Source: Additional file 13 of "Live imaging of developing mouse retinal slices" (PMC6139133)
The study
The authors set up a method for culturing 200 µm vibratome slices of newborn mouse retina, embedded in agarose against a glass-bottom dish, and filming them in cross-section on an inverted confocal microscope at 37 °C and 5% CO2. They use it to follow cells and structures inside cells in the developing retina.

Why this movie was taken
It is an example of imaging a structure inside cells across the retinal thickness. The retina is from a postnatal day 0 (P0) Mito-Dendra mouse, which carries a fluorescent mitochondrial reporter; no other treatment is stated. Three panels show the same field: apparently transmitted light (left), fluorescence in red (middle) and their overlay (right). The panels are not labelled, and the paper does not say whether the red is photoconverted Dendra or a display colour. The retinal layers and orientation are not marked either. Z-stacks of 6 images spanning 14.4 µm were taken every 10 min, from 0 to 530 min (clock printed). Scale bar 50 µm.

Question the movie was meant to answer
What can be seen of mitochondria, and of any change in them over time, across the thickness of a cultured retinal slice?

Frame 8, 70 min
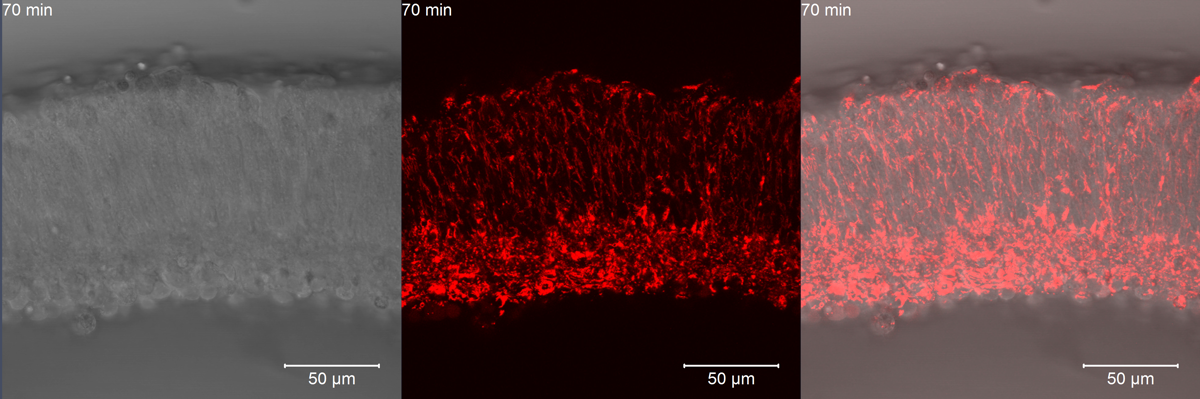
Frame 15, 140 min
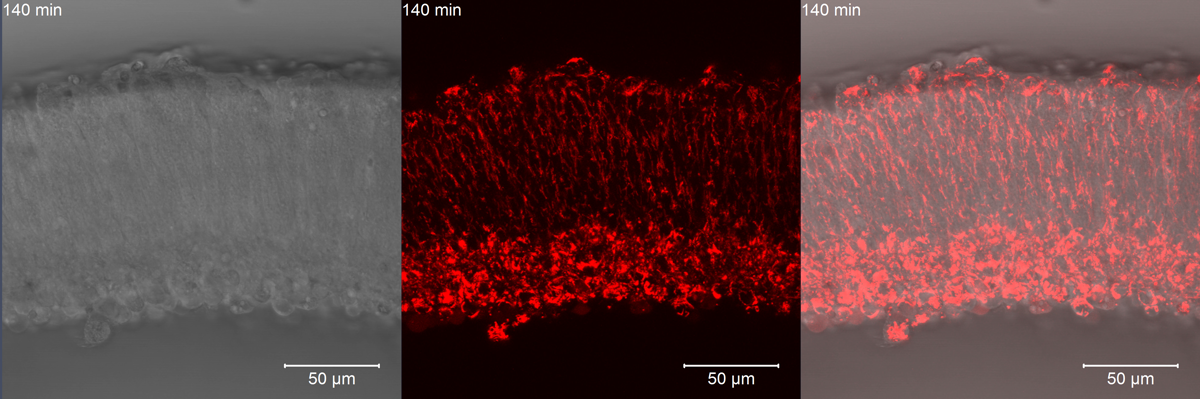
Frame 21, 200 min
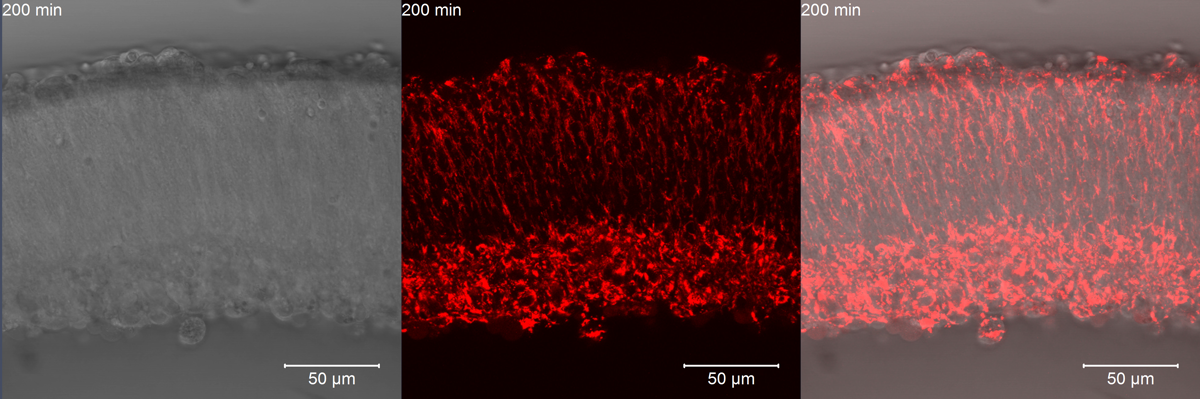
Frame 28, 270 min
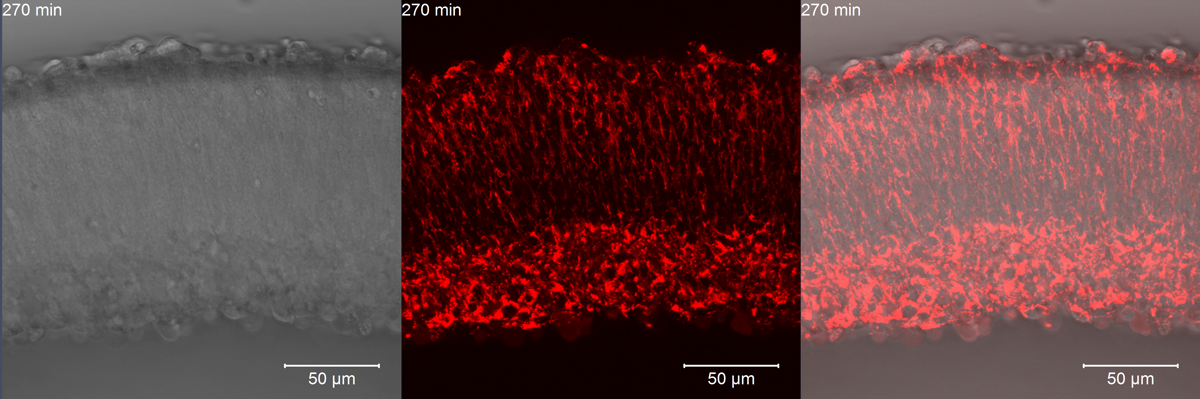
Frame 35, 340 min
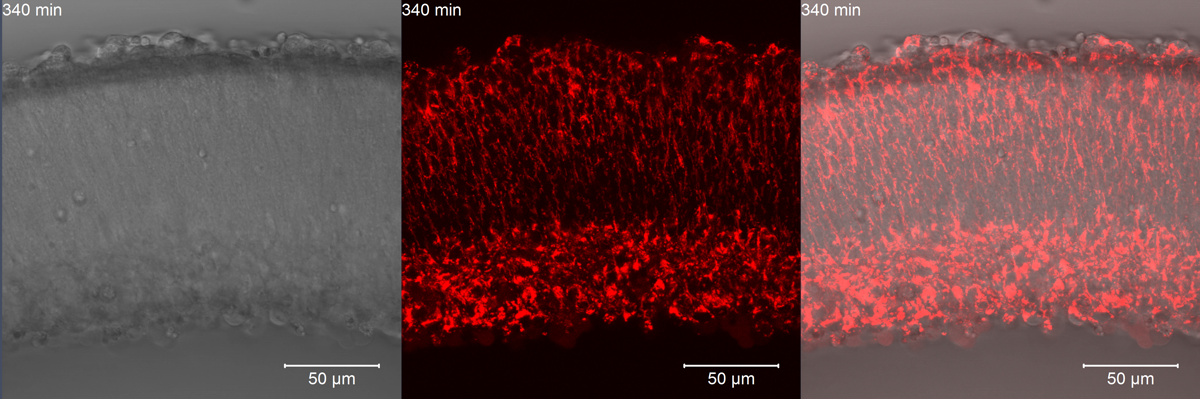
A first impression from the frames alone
A mitochondria-free rim builds outside an inner band that does not get thinner. Round bodies with weak, even label appear at the vitreal face from the first hour and join into a nearly continuous rim, about 8 to 26 µm deep by the earlier measurements. Over the same period the mitochondria-bearing band grows from about 34 to 42 µm. If a front of mitochondrial loss were simply moving inward, the band should shrink. The pattern suggests that surface cells balloon or extrude outward, perhaps while deeper tissue also expands. If the reporter is matrix-targeted, as is usual for such lines, even label would imply failed import or ruptured mitochondria, which is more than fragmentation. Autofluorescence and a changing imaged plane remain alternatives.

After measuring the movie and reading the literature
Dim rim appears as retinal slice spreads
In one cultured newborn mouse retina slice, faint, evenly glowing round bodies come to line the inner face while the tissue just beneath becomes dimmer; the mitochondrial band seems not to shrink partly because the in-focus slice widens by about 60% during filming, and whether cells are dying was not tested.

What cannot be tested comes first: these files hold no death dye, cell marker, separate focal planes or reporter-free slice, and only one Mito-Dendra retina. Everything below concerns that one slice.

At its inner (vitreal) face, smooth round bodies with weak, even label are real. A few are visible from about 40-70 min, but a measured rise in their area comes only after about 280-320 min, and a near-continuous rim from 400 min. Their edge matches an outline in transmitted light. Two balloons were followed closely. One became distinct within 10 min; the other was already dim and even from about 120 min. In 0 of 2 was a cell seen to pass from sharp mitochondria to even label.

The statement that the band does not get thinner is half right. Its half-height width is 34 um at the start, 46 um at 440 min and 38 um at the end, and a loose threshold agrees until the last frame; a strict threshold gives a band about half as wide. Brightness 6-30 um below the edge halves, while the deep side stays bright, so simple bleaching is unlikely. Against a large loss of mitochondria, total signal in the outer 70 um falls by only 8%.

The reason width misleads is that the in-focus retina itself widens from 107 to 171 um. Blurred tissue reaches about 22 um past the sharp edge at the start, and the sharp edge then moves out until that blur is gone, while the silhouette hardly moves. The slice is flattening, or the focal plane is shifting; I cannot separate these. One other P0 slice keeps its width (243 to 238 px). My earlier figure for the mTmG slice was clipped at the search limit and is withdrawn.

I favour swelling or blebbing cells superimposed on this section change (55%). A section change that merely reveals an already dead rim is a serious rival (30%). Tracking rim material back in time places it where blurred tissue already lay, which suits the rival. The source paper shows dye-permeable ganglion-layer cells at 0 h but does not discuss this rim. Bleb injury of neurons and early ganglion cell death in explants are known.

Even label does not imply ruptured mitochondria or failed import: the bodies are about as dim as the spaces between mitochondria in the neuroblastic layer. The useful lesson is modest: check how much of a slice is in focus before reading layer thickness.

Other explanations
1. Section change alone, revealing a rim that was already dead or poor in mitochondria: 30%. For: closing fringe, 0 of 2 conversions, nearly constant total signal, dead ganglion-layer cells at 0 h in the paper. Against: outer dimming with the deep side unchanged; one balloon first seen within 10 min, although it could have entered from another depth.
2. Outward extrusion with real tissue expansion, the first reader's preferred reading: 8%. For: the in-focus edge moves 28 um outward. Against: most of that travel fills a silhouette already present at 0 min.
3. Reporter escaping ruptured mitochondria, or failed import: cannot tell; an add-on to 1 or A. The bodies are not brighter than dim levels elsewhere. A moving grainy cell with bright mitochondria merges with even balloons at 260-300 min (1 cell), but may have left the imaged depth.
4. Bleaching or display drift: under 5%. Background and the deep side of the band are steady. Light damage to this slice cannot be excluded; the paper's dye test found no laser effect.

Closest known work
Nearest opened: PMC6139133 (source). Same: slice method, and dead cells in the ganglion cell layer after dissection. Differs: fixed dye at 0 and 16 h; no balloons, mitochondria or slice width.
PMC3758302 (opened, passages): cultured cortical neurons swell (perimeter +30%) after NMDA and go on to bleb damage. Same kind of balloon injury; differs in dissociated cells, added agonist, no mitochondrial label.
PMC3281910 (opened, passages): retinal explants show accelerated early ganglion cell death, possibly from axotomy; fixed counts over days.
Abstract only, not opened: PMC9962025 (ganglion cell loss in cultured retina versus nerve crush), PMC3513597 (review of oncosis and blebbing), PMC4368532 (excitotoxic mitochondrial damage, slice cultures), PMC2975648 (mitochondrial YFP retinas).
Left as new: only the live course of an even-labelled rim and outer dimming in one Mito-Dendra slice, confounded by widening of the section.

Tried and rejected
Correction: the mTmG 'constant thickness' in a check is not valid, because the inner edge returned (376 px) is the search limit. Only its outer edge (55-56 px) was measured; constancy is by eye. The wild-type Fucci thickness also failed (detected edges jump as nuclei fade); only the Cyclin D1-/- slice gave usable widths.
First edge measurement was clipped by the scale bar and search limit; redone left of the bar. One threshold for band width was rejected because 60, 90 and 120 disagree. The smooth-body detector fires on halo at 0 min (SD 12.6 against 7.1 at the end) and does not rise until about 320 min. Its deeper-tissue area falls from 249 to 23 um2 by 280 min, then rises to 672. Strip tracking slips (correlations 0.59-0.88; one row scattered from -31 to +5 um), so tissue-frame statements are inference. Segmented balloon area before 230 min picks up other pixels and is not used. The transmitted-light fringe includes blur; only its trend is used.

